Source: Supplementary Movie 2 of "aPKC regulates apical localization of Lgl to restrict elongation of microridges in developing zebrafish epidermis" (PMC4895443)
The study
The authors ask how microridges, actin-based protrusions on the apical surface of the periderm (the outermost epidermal layer), form during development, and test whether the polarity regulators aPKC and Lgl and non-muscle myosin II play a part.

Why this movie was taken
It is part of the wild-type description, used for comparison with aPKC-deficient embryos. Living, anaesthetised wild-type embryos carry clones of peridermal cells expressing LifeAct-TagRFP, which labels F-actin (shown in white on black). Confocal stacks (63x objective, 0.411 µm slice interval) were taken every 12 min during 19–22 hours post fertilization; playback is 6 frames per second. This file has 15 frames and a single panel: a 100 x 75 pixel area cropped from Supplementary Movie 1 and enlarged 3.2 times, so only a small region is seen. The bright structures are the F-actin-labelled microridges. No scale bar or clock is printed.

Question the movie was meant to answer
How do the shape, length and arrangement of individual microridges behave over time in wild-type peridermal cells at this stage?

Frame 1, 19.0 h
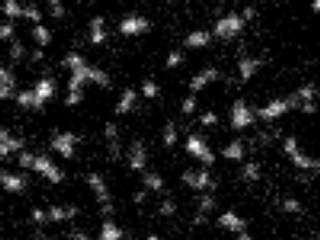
The periderm is the embryo's outermost epithelium, and its flat cells build microridges on the apical membrane facing the water. In fish epidermis generally, these are low folds of membrane filled with a branched actin network, and in mature cells they form long, labyrinth-like ridges thought to help hold mucus. LifeAct-TagRFP binds F-actin, so its signal reports where filaments are concentrated, though not whether they are being assembled, bundled or pulled. Ridge length should depend on the balance between actin addition and loss and on whether neighbouring structures join or split. aPKC, Lgl and non-muscle myosin II are candidate regulators, and this wild-type record gives the baseline for comparison.

At 19 h the apical actin is at an early, fragmented stage. Most of it sits in separate round puncta or short rods, with actin-poor cortex between them, and there is no continuous ridge pattern or shared orientation. A few structures are longer or branched, and one short rod has a fainter punctum almost touching its end. That arrangement could come from puncta fusing, from one ridge breaking up, or from a single ridge with uneven actin along it; one frame cannot separate these. Following the same structures over the next frames should show which occurs.

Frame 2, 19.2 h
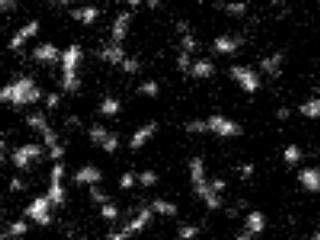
The apical actin has rearranged so much in 12 min that few structures can be matched with confidence, yet the population looks much the same: isolated puncta and short rods on actin-poor cortex, with typical length unchanged and only the few longest pieces longer. This suggests that early ridges are labile rather than fixed units that simply grow. In mature zebrafish microridges, marked actin disperses within a few minutes (PMC4309568), so this interval probably allows several rounds of filament assembly and loss.

Where a three-armed structure stood at 19.0 h, there is now a straight, brighter rod with separate puncta around it. If it is the same structure, it lost or detached an arm; it could equally be a neighbour that slid in along the cortex. The cell as a whole hardly moved: in the wider record from which this crop comes, its borders shift by only about half a punctum's width. The sampling is therefore too coarse here to assign fusion or fission, or to implicate myosin II.

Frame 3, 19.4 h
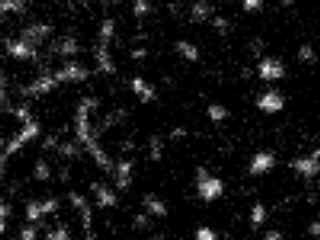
Longer actin structures now lie beside a population that is still punctate, so ridge elongation is probably local and not synchronous across the apical surface. On one side of the crop, F-actin forms a long bent ridge, a straight rod and two elongated segments lying nearly end to end; on the other side, it remains in compact, well-separated puncta. Both patterns belong to one cell, since the crop lies wholly inside a single periderm cell in the wider record. F-actin also covers about a fifth less of this patch than at 19.2 h, although the cell as a whole does not dim, so the thinning is local.

The longer ridges are beaded and mostly dimmer than the brightest puncta. That would fit short units joining end to end, as in later work where actin pegs coalesce into ridges (PMC7535935). It would also fit new filaments assembling along a line, or a continuous ridge with uneven actin. None of these ridges can be traced securely to precursors at 19.2 h. The cell borders moved by less than a punctum's width, so the longer ridges probably formed here or slid in along the cortex.

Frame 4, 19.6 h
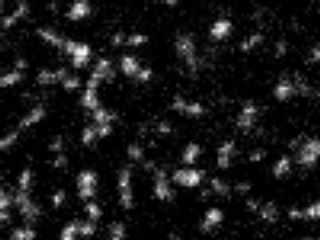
Two of the longer ridges persist across this interval, while actin fills in again in the formerly punctate half of the crop. The slanted rod and the bent ridge are displaced together, by about a punctum's width, as are the cell's own borders, so they are almost certainly the same structures carried with the cell. They outlast 12 min, although their actin probably turns over within it. Persistence does not mean steady lengthening: the rod now has an actin-poor gap and the bent ridge is more kinked. The gap could be local filament loss or the start of a split.

In the other half, where a few compact, well-separated puncta stood at 19.4 h, there are now more elements, many of them dimmer than those puncta and several two-lobed or short rods, and F-actin covers about a quarter to a third more cortex. New filament nucleation could produce this, as could large puncta breaking up; the small movement of the cell is not enough to bring in a new patch. Without a match for each punctum I cannot choose. Elongation remains patchy.

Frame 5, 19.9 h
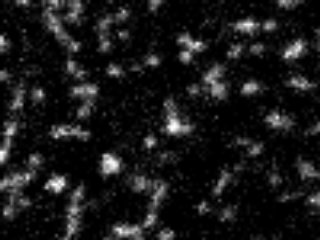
The apical actin seems to be lengthening and fragmenting at the same time in different places, so there is still no steady gain in ridge length. Where the long, beaded, bent ridge ran at 19.6 h, F-actin now lies in several short rods and puncta separated by actin-poor cortex, and nothing nearby keeps its shape. The ridge therefore probably broke up within 12 min, perhaps by local filament loss at weak links between beads; its survival from 19.4 h did not make it stable.

Nearby, a continuous beaded rod now occupies an area that held separate puncta and short pieces, as expected if neighbouring units join, though new assembly between them would look the same. Elsewhere, a bright punctum bears two dimmer arms, which could be a punctum extending or short ridges meeting at a node. The cell borders moved by less than a punctum's width, so movement of the whole surface cannot explain these changes. Sliding of ridges along the cortex still could, and neither joining nor splitting is demonstrated.

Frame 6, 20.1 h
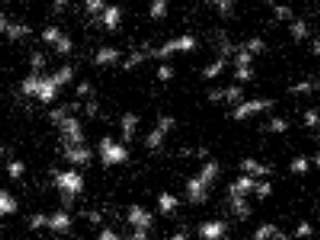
The apical actin keeps remodelling without a net gain in ridge length, and the elongated structures seem less durable than the compact foci. Two of the brightest puncta have plausible counterparts close to their 19.9 h positions, one now with a small side lobe, whereas the beaded rod between and above them is gone. A dimmer, kinked chain lies there instead, so the rod may have bent and lost filaments, or disassembled while new actin formed nearby. The bright punctum with two arms has also gone, leaving only a dim short rod close by.

Elsewhere, F-actin forms a long ridge, bright at one end and fading along its length, roughly where there were separate puncta, and a branched cluster has appeared near the kinked chain. Both would fit neighbouring units joining, or fresh assembly between them. The cell borders near this patch barely moved, so these changes lie in the cortex itself. Dense foci probably hold more filaments and so survive turnover better than thin links, but two tentative matches are weak support.

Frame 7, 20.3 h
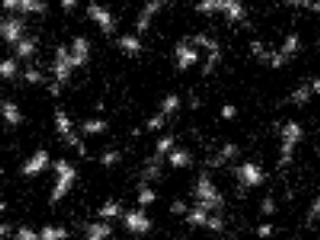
The apical actin has been redistributed again without net ridge lengthening, and compact foci now look no more durable than elongated ridges. Of the two bright puncta that seemed to persist to 20.1 h, one site now holds only a dim punctum and the other a bent rod. This weakens my suggestion that dense foci survive turnover better. The rod could be a focus spreading into a ridge as filaments assemble along one axis, or a neighbour that moved in.

The kinked chain may persist as a narrower, tapering line of beads, which would fit filament loss along its links. Near the bright end of the former long ridge, F-actin now forms a focus beside a curved, broken arc, so that ridge lost most of its length within 12 min. Bending, breakage and fresh assembly could all contribute; the cell itself moved by less than half a punctum's width, so what limits matching is the pace of remodelling, not drift. Short, irregular shapes at many angles show that no stable ridge pattern has yet formed.

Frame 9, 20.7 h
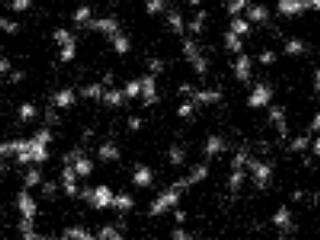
The apical actin seems to swing between compact foci and strings of short units, so the ridges are still being built and dismantled rather than steadily lengthened. The bent rod seen at 20.3 h gave way within 12 min to a bright focus and a smaller one along much the same line. That fits a ridge breaking at a weak point while its actin condenses, so if it did spread from a focus, the spreading was reversible. Over the same 12 min, the focus beside the broken arc became one bright, round focus as the arc was lost, another sign of condensation. By 20.7 h that focus had gone too.

By 20.7 h, F-actin puncta and short rods line up in loose rows, one across cortex that had been mostly actin-poor. A thin, beaded ridge now spans an area that held little more than an isolated focus 12 min earlier. Such rows could be units about to join, or low ridges with uneven actin; chance spacing is also possible. New assembly probably contributes, since the cell borders were almost still, but no joining event was captured.

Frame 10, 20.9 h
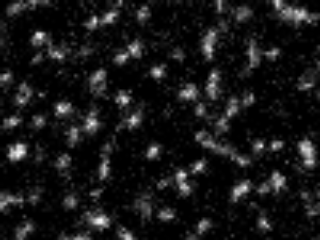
The apical actin has shifted back toward separate foci across much of the crop, while elongating locally, so the cycle of building and dismantling continues without net ridge lengthening. The loose row crossing formerly actin-poor cortex at 20.7 h did not become a ridge: its area now holds scattered puncta. This weakens my suggestion that such rows are units about to join, though joining and separation could both fit within 12 min.

The thin, beaded ridge has also gone, and a two-lobed focus with puncta on either side lies near its former path, as expected if it fragmented at its weak links. F-actin forms a new long, slender ridge that begins close to where one end of the lost ridge lay and runs across dim puncta and bare cortex, with a beaded chain at an angle toward it. Assembly between neighbouring units, perhaps seeded by the surviving end, probably contributes. The two do not clearly connect. The cell moved by less than half a punctum's width, so its drift did not bring them in.

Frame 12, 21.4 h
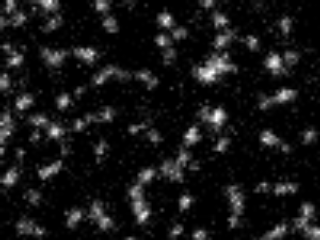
The apical actin gathers into larger assemblies in places, but the individual ridges remain short-lived. The long, slender ridge of 20.9 h was gone 12 min later, so its elongation was transient, and the beaded chain beside it also lost its form. By 21.1 h, a bright focus, a smaller bead and a slanted rod formed a jointed chain nearby. At 21.4 h a broad, irregular cluster lies near its upper end, as expected if neighbouring units were drawn together, though new branching around the focus could look the same.

Elsewhere, F-actin now forms a curved, beaded ridge where there were mostly dim puncta at 21.1 h, and further beads continue its line, so that a loose chain crosses about a third of the crop. A broken arch lies where two short rods had been. The cell borders were nearly still over the last 12 min, so local assembly or joining fits better than drift. Later work in periderm links myosin-based cortical contraction to the coalescence of actin pegs (PMC7535935), but contraction cannot be seen here, and these longer forms may prove as reversible as earlier ones.

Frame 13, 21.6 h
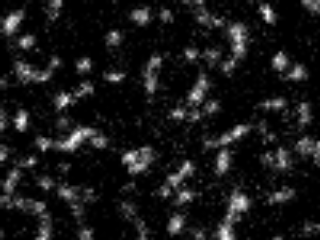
The apical actin is redistributed from compact clusters into elongated ridges in several places, but the gain depends on remodelling rather than on older ridges growing. The broad cluster of 21.4 h has gone, leaving a slanted rod and separate dimmer pieces around its site, so its gathering was reversible. The cell borders shifted by less than half a punctum's width, so bulk drift does not explain the loss; local dispersal or filament disassembly is more likely. A bright punctum next to the former arch stayed in place and now bears a short dim rod where a faint separate punctum had been, as expected if it extended or joined its neighbour.

F-actin also forms a tapering, beaded ridge across cortex that was mostly bare between separate foci, probably by new assembly along a line or by neighbours joining. Elsewhere, a wavy ridge lies where a loose chain of short units had been, which would fit joining. The curved ridge and broken arch of 21.4 h have both lost their form, so longer ridges still look labile.

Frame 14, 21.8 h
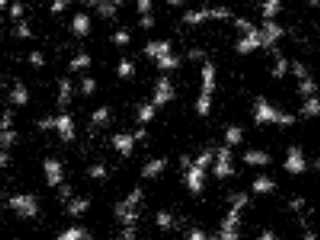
The apical actin is again broken into compact foci across much of the crop while it elongates elsewhere, so ridge building remains local and reversible. Both longer forms noted at 21.6 h have gone. In place of the wavy ridge there is a bright focus with faint extensions, and separate foci surround the site of the tapering one, so whichever process made them, joining or new assembly, left no stable ridge. Fragmentation at weak links or filament disassembly could explain this.

Cortex that was bare between them now carries foci in a loose slanting row. New nucleation may contribute, but similar rows have dispersed before. F-actin also forms a long, broken arch where there were mostly puncta and shorter pieces. A slanted rod may have straightened and lengthened, but a different rod in its place would look the same. One ridge near the crop's edge clearly persists, in place but dimmer. With this ridge fixed and the cell borders nearly still, drift does not explain the changes around it: some ridges outlast 12 min while their neighbours are rebuilt.

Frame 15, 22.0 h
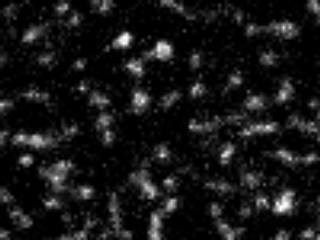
The apical actin condenses into compact foci in one part of the crop while extending into slender ridges in another, so remodelling is still local at the end of this record. Three neighbouring foci have plausible counterparts at 21.8 h: one is now brighter, and a lobed cluster beside it has become a single round focus, as expected if its actin was drawn together or its outer filaments were lost. They kept their places although the cell borders shifted by about a punctum's width, so the matches are not certain. The rod that may have lengthened has given way to separate puncta along much the same line, which fits breakage, and the broken arch has gone.

Farther along, F-actin forms several beaded segments at similar angles where there were mostly foci and short rods. Joining or new assembly could produce them; the shared angle is within what chance allows for so few pieces. Over three hours, this wild-type patch shows labile, reversible ridges with no sustained lengthening: its units rise from about 40 to about 50, and their typical length falls slightly. What drives the remodelling, including any part for myosin II, remains untested here.

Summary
Periderm cells build microridges as actin-filled folds of their apical membrane. In other work these arise as actin pegs coalesce, helped by Arp2/3 and myosin-based cortical contraction (PMC7535935). LifeAct here reports F-actin density only, so assembly, joining and contraction cannot be separated.

At 19.0 h the apical actin formed mostly puncta, short rods and a few branched pieces on actin-poor cortex. By 19.4–19.6 h part of this single cell's surface carried longer, beaded ridges, two of which persisted across 12 min, while the rest stayed punctate. From 19.9 to 20.9 h actin seemed to alternate between foci, loose rows and slender ridges, and most longer forms were gone by the next frame. Around 21.4 h it formed a broad cluster and a curved ridge, both lost by 21.6 h. At 22.0 h round foci lay beside several beaded segments at similar angles. Throughout, actin probably assembled, joined and broke up locally, with no net lengthening. Few structures could be matched across 12 min, mainly because the actin remodels faster than it was sampled: between frames, the cell itself moved by less than a tenth of the crop width.

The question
The movie answers the question partly. As a population, wild-type microridges at 19–22 h are short, irregular and variable, with longer or branched forms scattered among puncta and rods. Typical length does not increase; in this crop it falls slightly (median about 7% to 6% of the crop width) while units rise from about 40 to 50, and over the rest of the cell length stays level. The same measure readily finds long ridges in the wild-type record at 27–30 h, so sustained lengthening should have been detected. The arrangement never becomes a continuous pattern.

Individual ridges are labile. Few outlast 12 min (two at 19.4–19.6 h, one at 21.6–21.8 h), and pattern similarity between successive frames is close to that between frames an hour or more apart. In the wild-type record at 21 h sampled every 30 s, the pattern is almost unchanged between frames and loses about half its similarity over 12 min, so remodelling is gradual but too fast for this sampling. The breakup of the bent ridge (19.6–19.9 h) and the loss of the cluster (21.4–21.6 h) suggest that ridges shorten as well as lengthen, but neither fusion nor fission was captured. The movie gives a baseline and does not test aPKC, Lgl or myosin II.

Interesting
First, longer ridges are often beaded, for example at 19.6, 21.4 and 22.0 h. They could be chains of joined units with weak links where they break; the rod at 19.6 h does show a real gap in its actin. I am moderately sure of the beading, less of its meaning, because pixels are coarse. Imaging every 5–10 s at higher resolution, with a membrane marker, would show whether the fold is continuous across the gaps.

Second, foci and ridges seem to interconvert while the fraction of cortex covered by F-actin stays within about 10% of its mean, apart from a local dip of about a fifth at 19.4 h, as if a limited actin pool were shared. This is a guess. Following total signal and ridge length over time, then mildly inhibiting Arp2/3, would test whether one structure's gain is another's loss.

Third, several segments share a similar angle at 22.0 h, unlike the mixed angles at 20.3 h. This could reflect local tension or cell stretching, but with about 15 elongated pieces it is not beyond chance. Measuring ridge angles against cell shape, before and after laser cutting of cell borders, would test it.

